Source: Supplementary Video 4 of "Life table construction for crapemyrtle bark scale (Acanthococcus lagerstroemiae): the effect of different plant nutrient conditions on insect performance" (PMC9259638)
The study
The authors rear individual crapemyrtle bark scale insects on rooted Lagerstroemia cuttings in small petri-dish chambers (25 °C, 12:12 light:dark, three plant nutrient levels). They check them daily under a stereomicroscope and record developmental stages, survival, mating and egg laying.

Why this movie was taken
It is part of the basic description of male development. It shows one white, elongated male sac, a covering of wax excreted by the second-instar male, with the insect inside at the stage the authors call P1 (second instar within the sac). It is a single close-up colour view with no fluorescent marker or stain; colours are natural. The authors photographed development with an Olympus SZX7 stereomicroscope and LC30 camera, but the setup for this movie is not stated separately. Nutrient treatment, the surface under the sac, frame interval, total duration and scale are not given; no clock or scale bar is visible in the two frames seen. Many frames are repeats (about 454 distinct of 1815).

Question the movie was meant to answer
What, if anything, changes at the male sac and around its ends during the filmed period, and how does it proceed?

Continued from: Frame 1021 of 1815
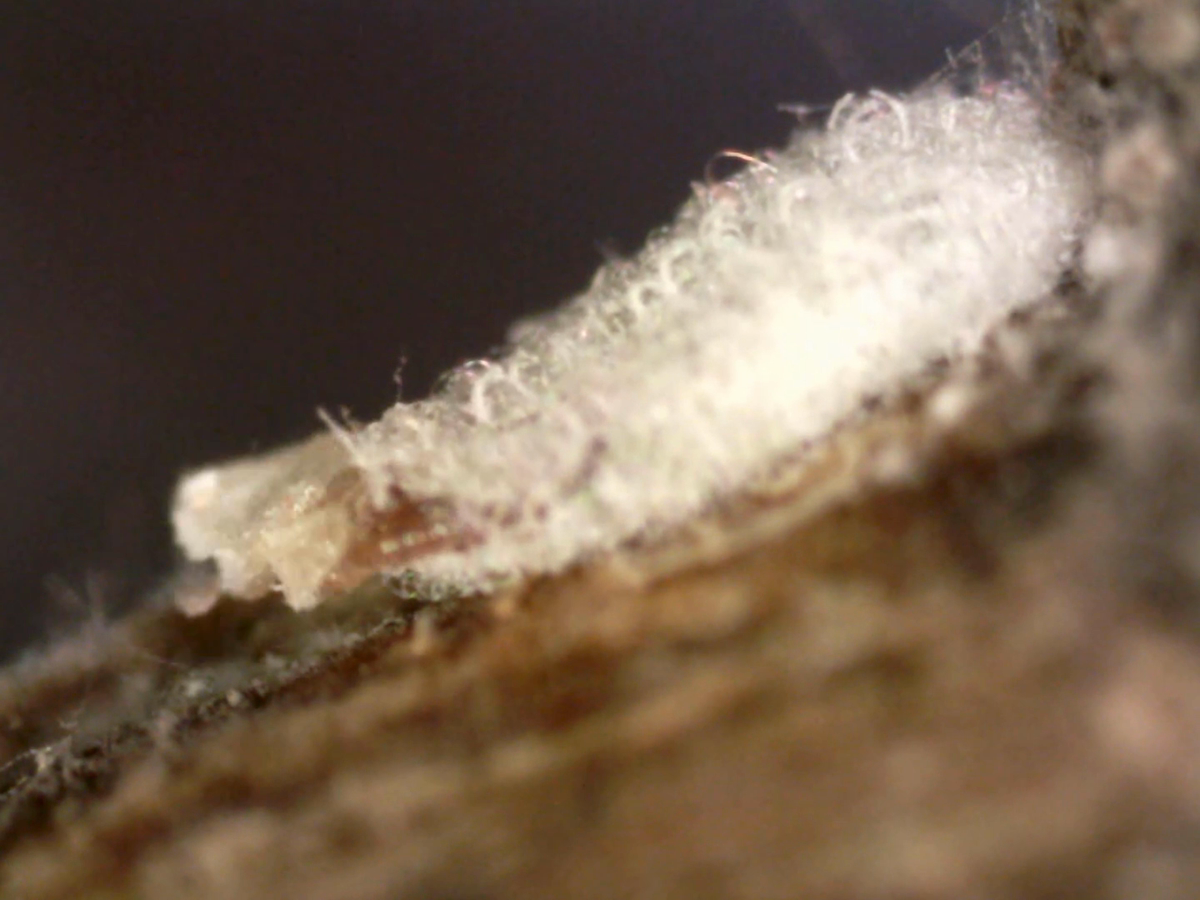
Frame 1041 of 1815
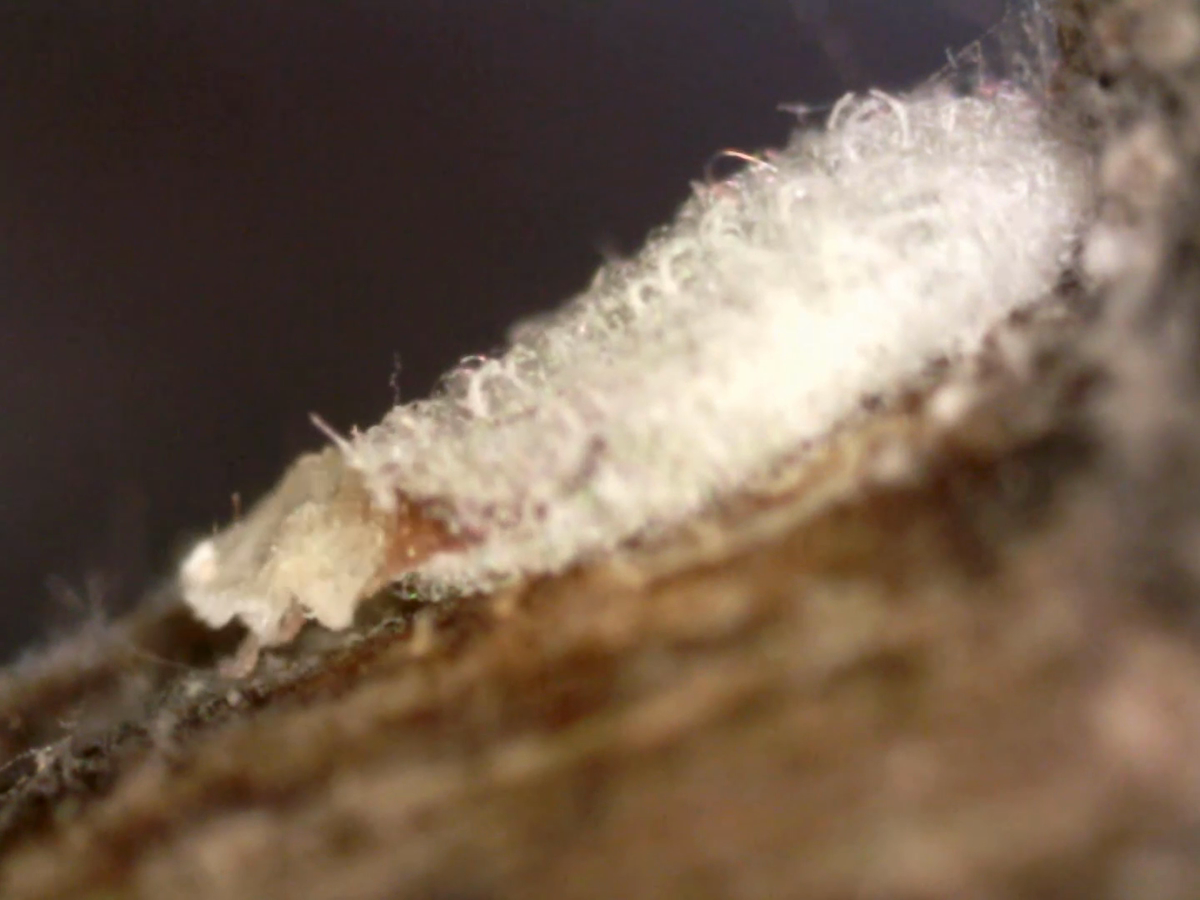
The male repeatedly works his abdomen in and out behind the crumpled skin, rocking it without yet getting rid of it. His brown surface shrinks as the skin swells outward, widens again, then stretches into a long strip with lengthwise lines as the cream part rides up toward the spike. Finally the surface contracts to a small patch while the skin swings down toward the bark. These reversals fit body-wall muscles alternately extending and bending the abdomen, and the lines are probably folds in flexible cuticle.

The tan strip slips into clearer view below, curls into a hook and ends up dangling, limp like thin cuticle. Short, stiff bristles stand on the skin's upper surface, most clearly near its tip at the end. Second-instar felt scales carry stout dorsal setae, so the bristles fit a cast second-instar skin and would not be expected on loose felt. The brown abdomen behind it is then probably the next stage, the prepupa, caught in the act of finishing its moult. The tip hangs lower but reaches no further out, and the skin remains attached.

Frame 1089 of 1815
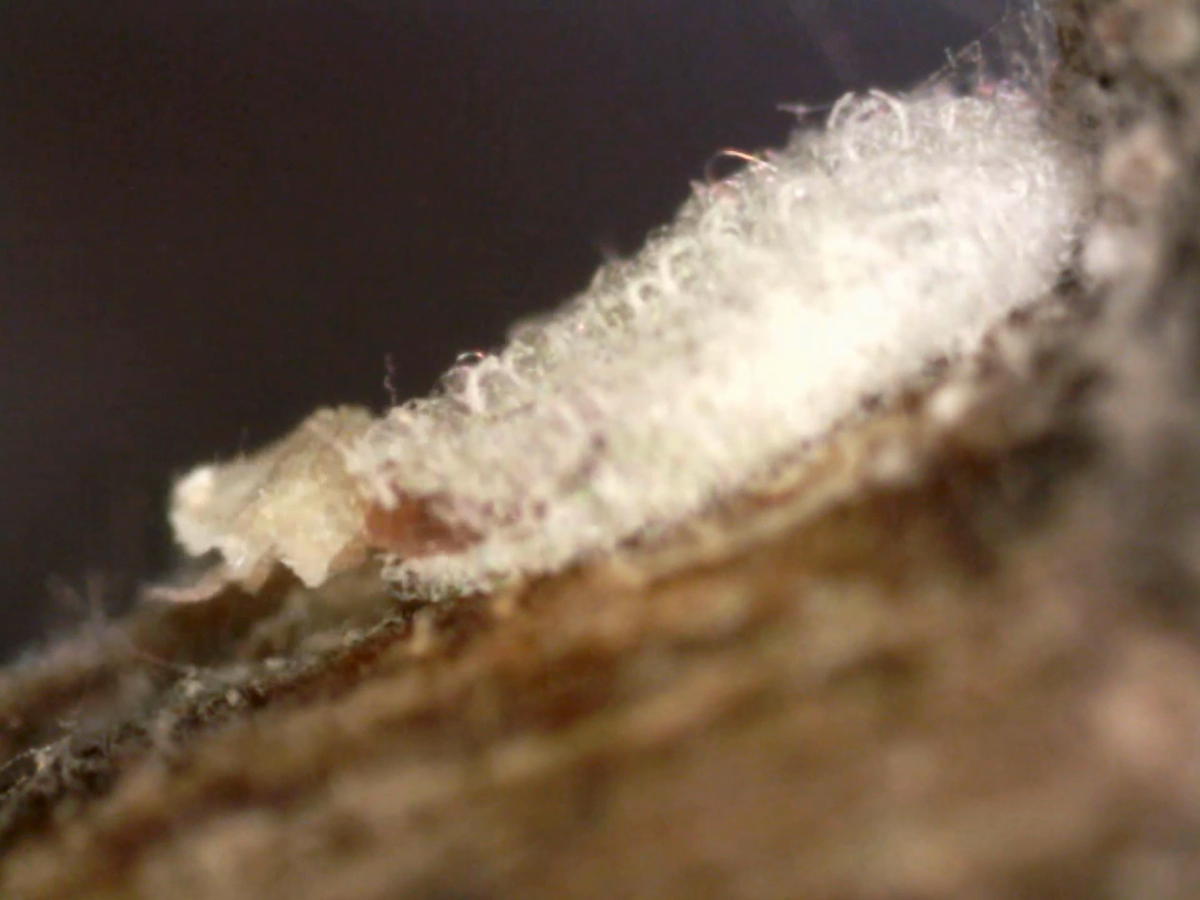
The male keeps pumping his abdomen against the crumpled skin, and his strongest push so far fills it out into a rounded cap. His brown surface widens, shrinks, then lengthens and broadens over successive strokes. At the peak, near frame 1077, rows of pale dots lie fully exposed, with the cream layer arching over his rear and the bristly tip tucked low. In one quick reversal, by frame 1089, the brown surface shrinks to a small, smooth patch as the cap collapses into folds and its tip swings up and outward, trailing the tan strip.

This inflate-and-crumple behaviour shows a thin, flexible sleeve that still fits over the end of his abdomen and is filled by it on each push. Shedding therefore looks incomplete: the front of the old skin has probably slipped back already, and the last part is being worked off his rear. The rim spike is hidden behind the skin in the final swing. The skin gains little distance and stays attached.

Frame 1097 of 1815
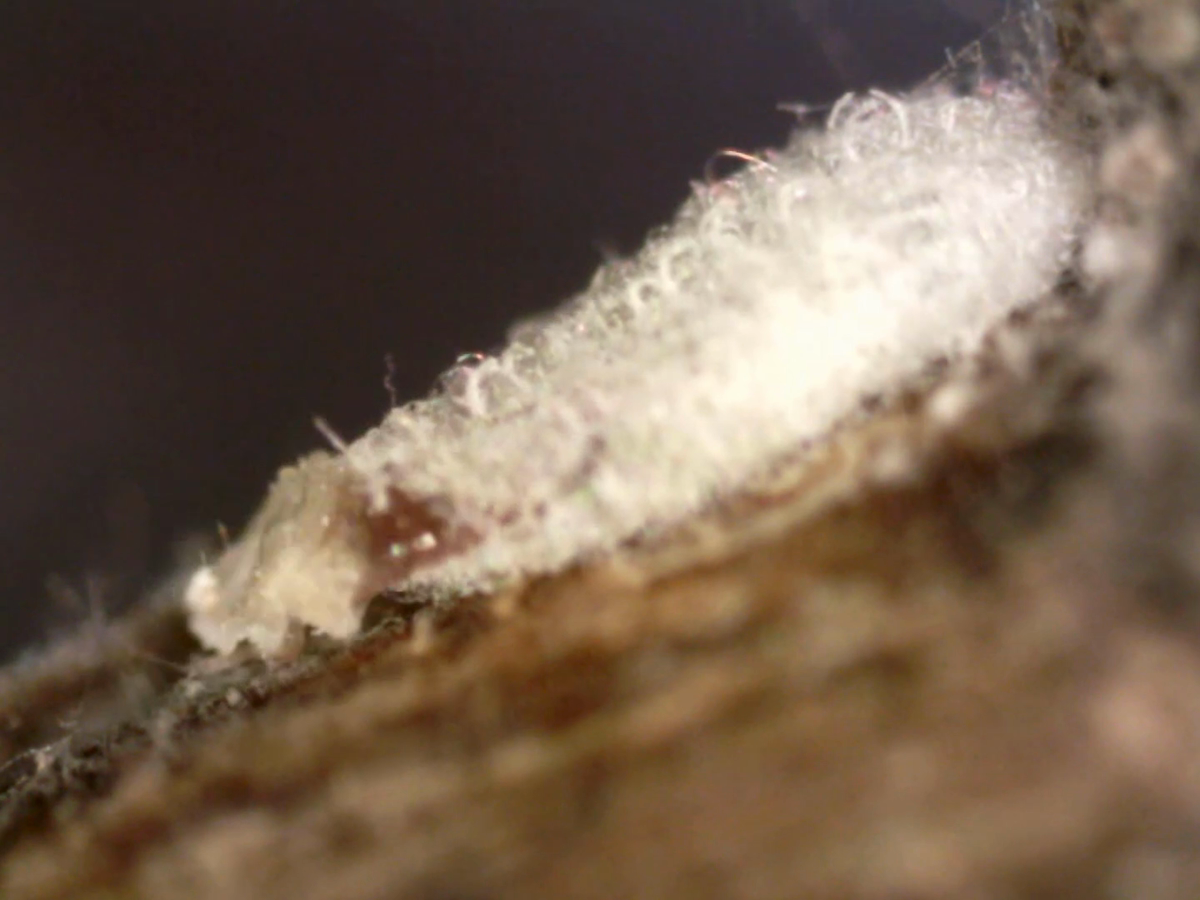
The male makes another full stroke, then sets his abdomen lower, bringing the crumpled skin down to the bark. He first drives his rear outward: his brown surface lengthens, its pale dots run together into short dashes, and the skin again fills into a rounded cap with its tip and tan strip bent downward. He then partly draws back, and the cap collapses into folds running along its length. The dashes could be motion blur, or closely spaced points glinting on moist, convex cuticle.

Unlike after the previous stroke, the skin stays low, and his brown surface reaches down over the sac's lower lip, where the clear loops look flattened or covered. He is probably bending his abdomen downward as well as pumping it. Contact with bark could help drag the loosening skin backward, but no slippage is evident. Repeated filling and folding again fits a sleeve-like old skin around his rear. The rim spike is back in view. Nothing has come free.

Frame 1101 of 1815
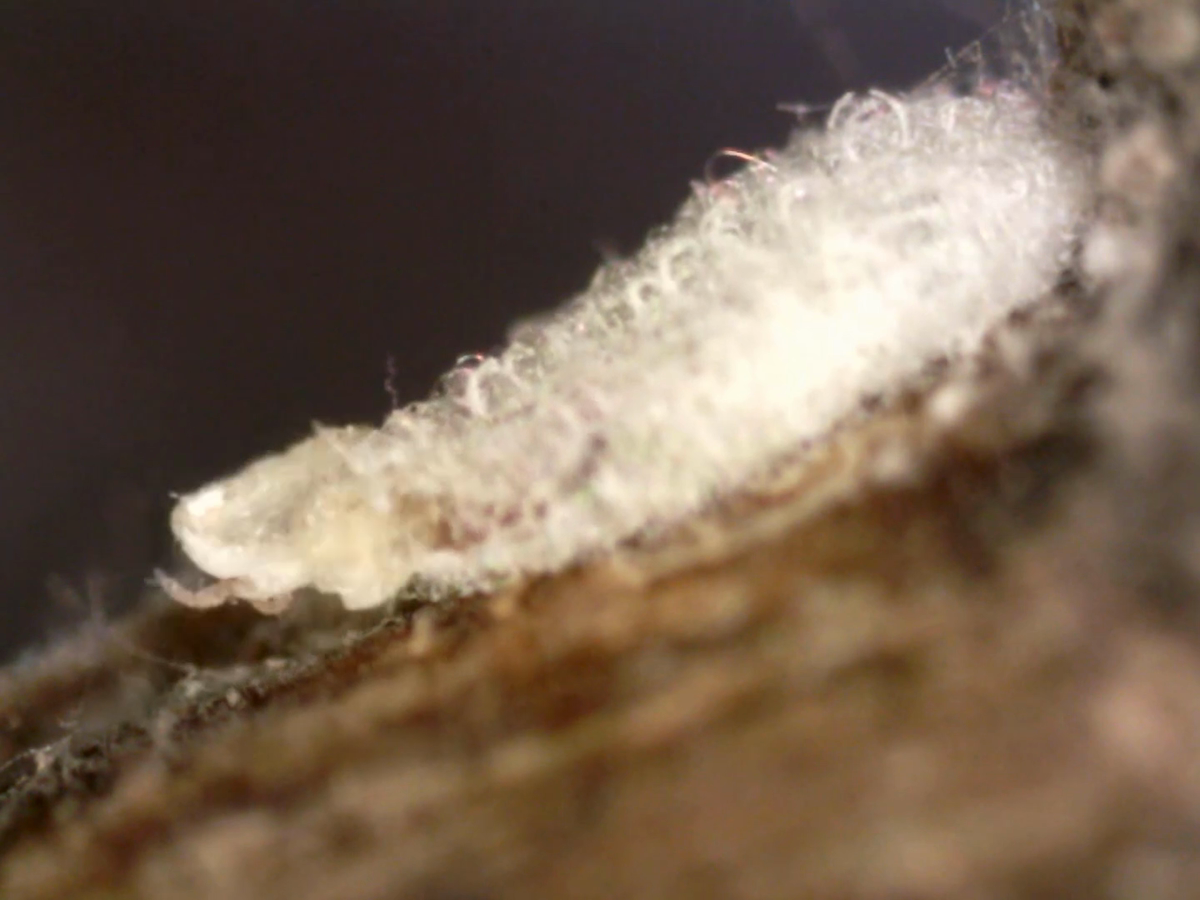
The male draws most of his abdomen back into the sac within a few frames and levers the crumpled skin up off the bark. His exposed brown surface shrinks to a small, dull patch behind the lower lip. The skin swings from hanging to nearly level, loses most of its lengthwise folds and opens into a pale, hollow scoop. Straightening the abdomen as he retracts it would explain both changes.

The scoop keeps its shape with little brown body visible behind it, as a partly emptied, springy skin would. The tan strip comes free of the bark with it and hangs below in a curl with a scalloped edge, probably thin, folded cuticle. Because the skin lifted away so readily, the bark did not grip it, which weakens my idea that contact was helping to drag it off. The tip reaches only slightly further out, and the skin remains attached.

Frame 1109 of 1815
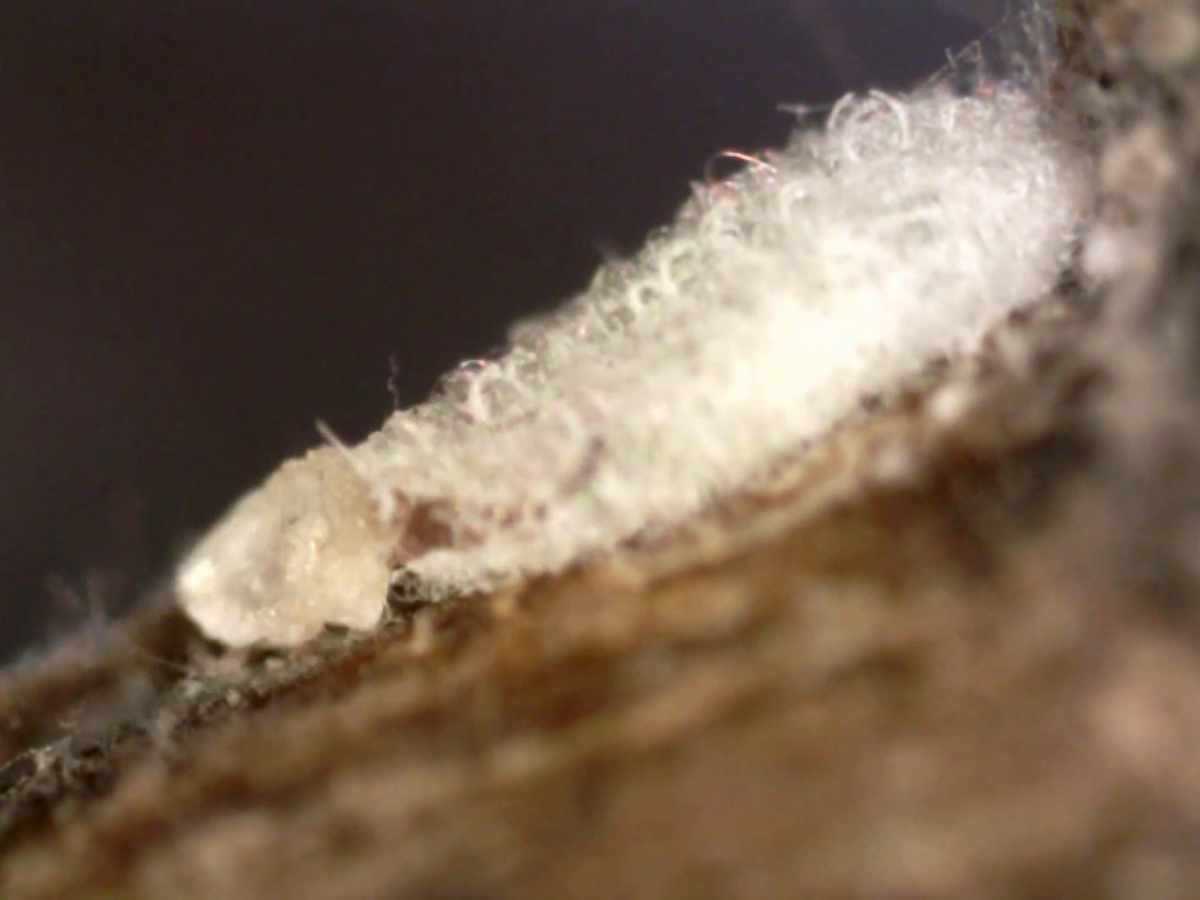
The male makes another quick stroke, rolling the crumpled mass over and lowering it toward the bark, and its rear edge now stands clear of the sac's side. First his brown surface widens and glistens in the gap, with a narrow strip reaching out behind the mass, which buckles into a narrow, sagging form with bristles standing on top. Then the brown shrinks to a recessed patch as the mass swings down and rounds out. Rolling and bending of the abdomen probably drives this; the rounding could mean that his rear has pushed inside, or simply that a broader face has turned into view.

The exposed rear margin, with brown tissue set back behind it, looks like the open end of a sleeve and modestly favours a nearly worked-off skin. Because it buckled so easily, it is limper than the springy scoop I described last time. The tan strip is now tucked below, and the rim spike still stands on the sac. The mass reaches no further out and is not visibly free.

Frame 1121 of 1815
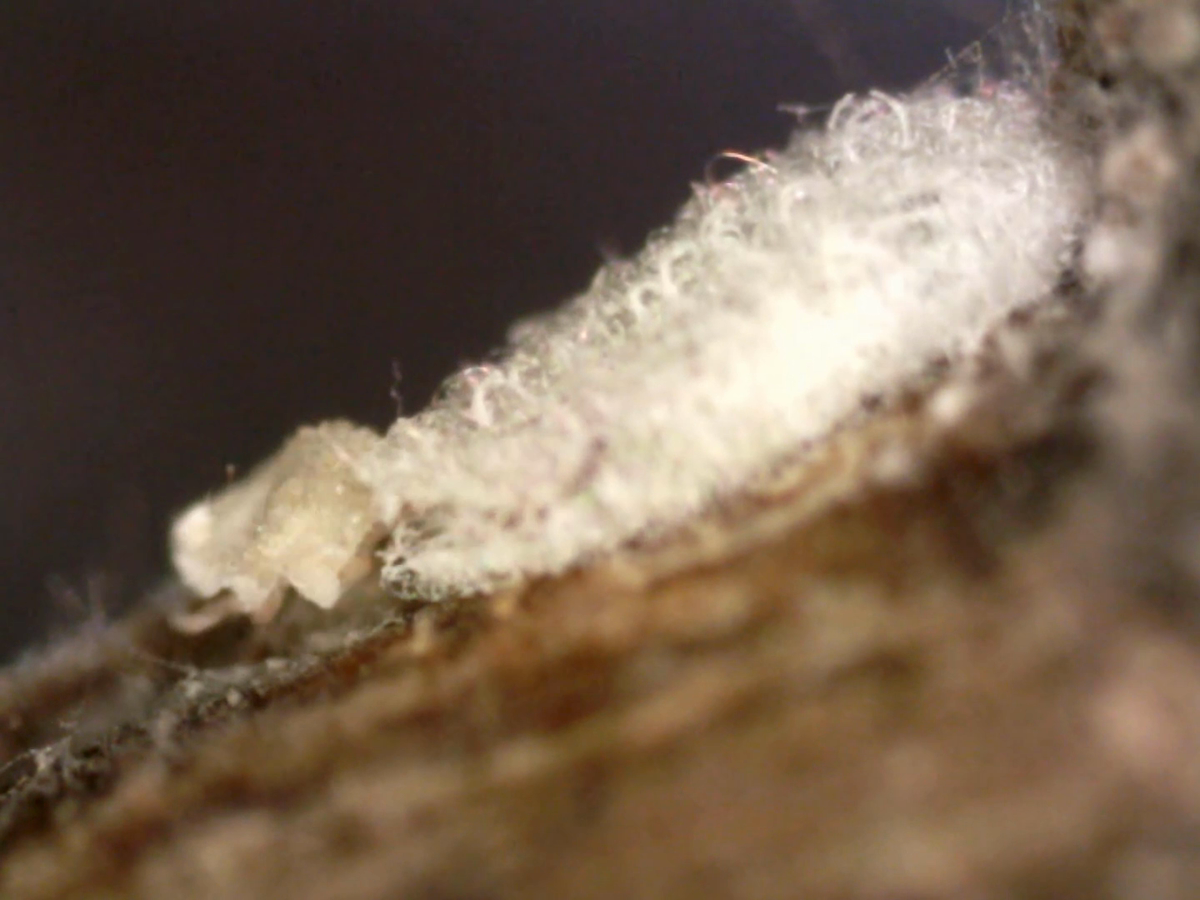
The male withdraws his brown abdomen from view and leaves the crumpled mass outside, hanging against the upper rim of the opening. He first levers it up from the bark into a nearly level scoop, while its cream rear part covers the gap and the tan strip swings out below. A small brown patch then briefly reappears. Finally, the mass rolls and buckles into a narrow, angular fold as the brown surface retreats, and the flecks along the wall fade, as expected if his body moves deeper inside or away from the felt.

Frayed wax filaments now stand up across the lower lip, probably springing back as his abdomen stops pressing on them. A clear space separates the lip from the mass, so little visible body supports it from below. This strengthens the case for a nearly shed skin, now held by the upper felt or a hidden attachment to him. The rim spike is no longer distinct and may be folded against the mass. The tip has gained no distance, so release is not yet shown.

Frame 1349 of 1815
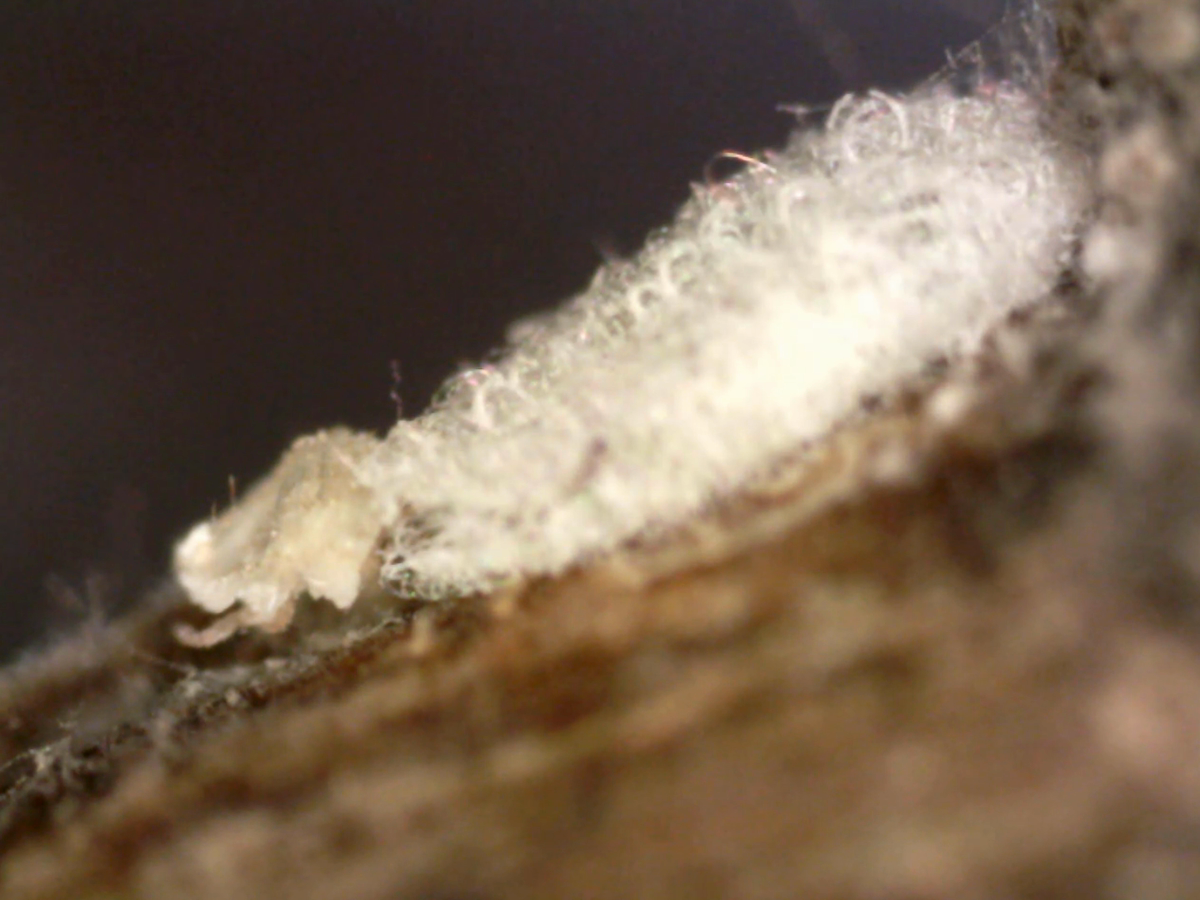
The male stops pumping and draws further into his sac, leaving the crumpled skin to sag at the opening. Early on, the skin sinks slightly toward the bark and its folds sharpen into a central crease, while the last brown edge behind it dwindles. The brown flecks along the lower wall fade more gradually until most are gone, the felt over the free end brightens, and the attached end loses its extra brightness. All three fit his dark body moving away from the opening toward the attached end. One elongated dark mark persists, so it probably lies in or on the felt.

After that the skin settles only very slowly, by about 2 pixels, or 0.3% of the sac's length, while the sac itself stays put. So small and steady a drop looks like passive sagging and not a push. An abdomen still inside would probably show some brown or quicker movement, so this slack state fits a nearly emptied old skin. It still hangs from the upper rim, and a hidden link to him is possible. He may be resting between bouts or have finished pushing; the real length of this pause is unknown.

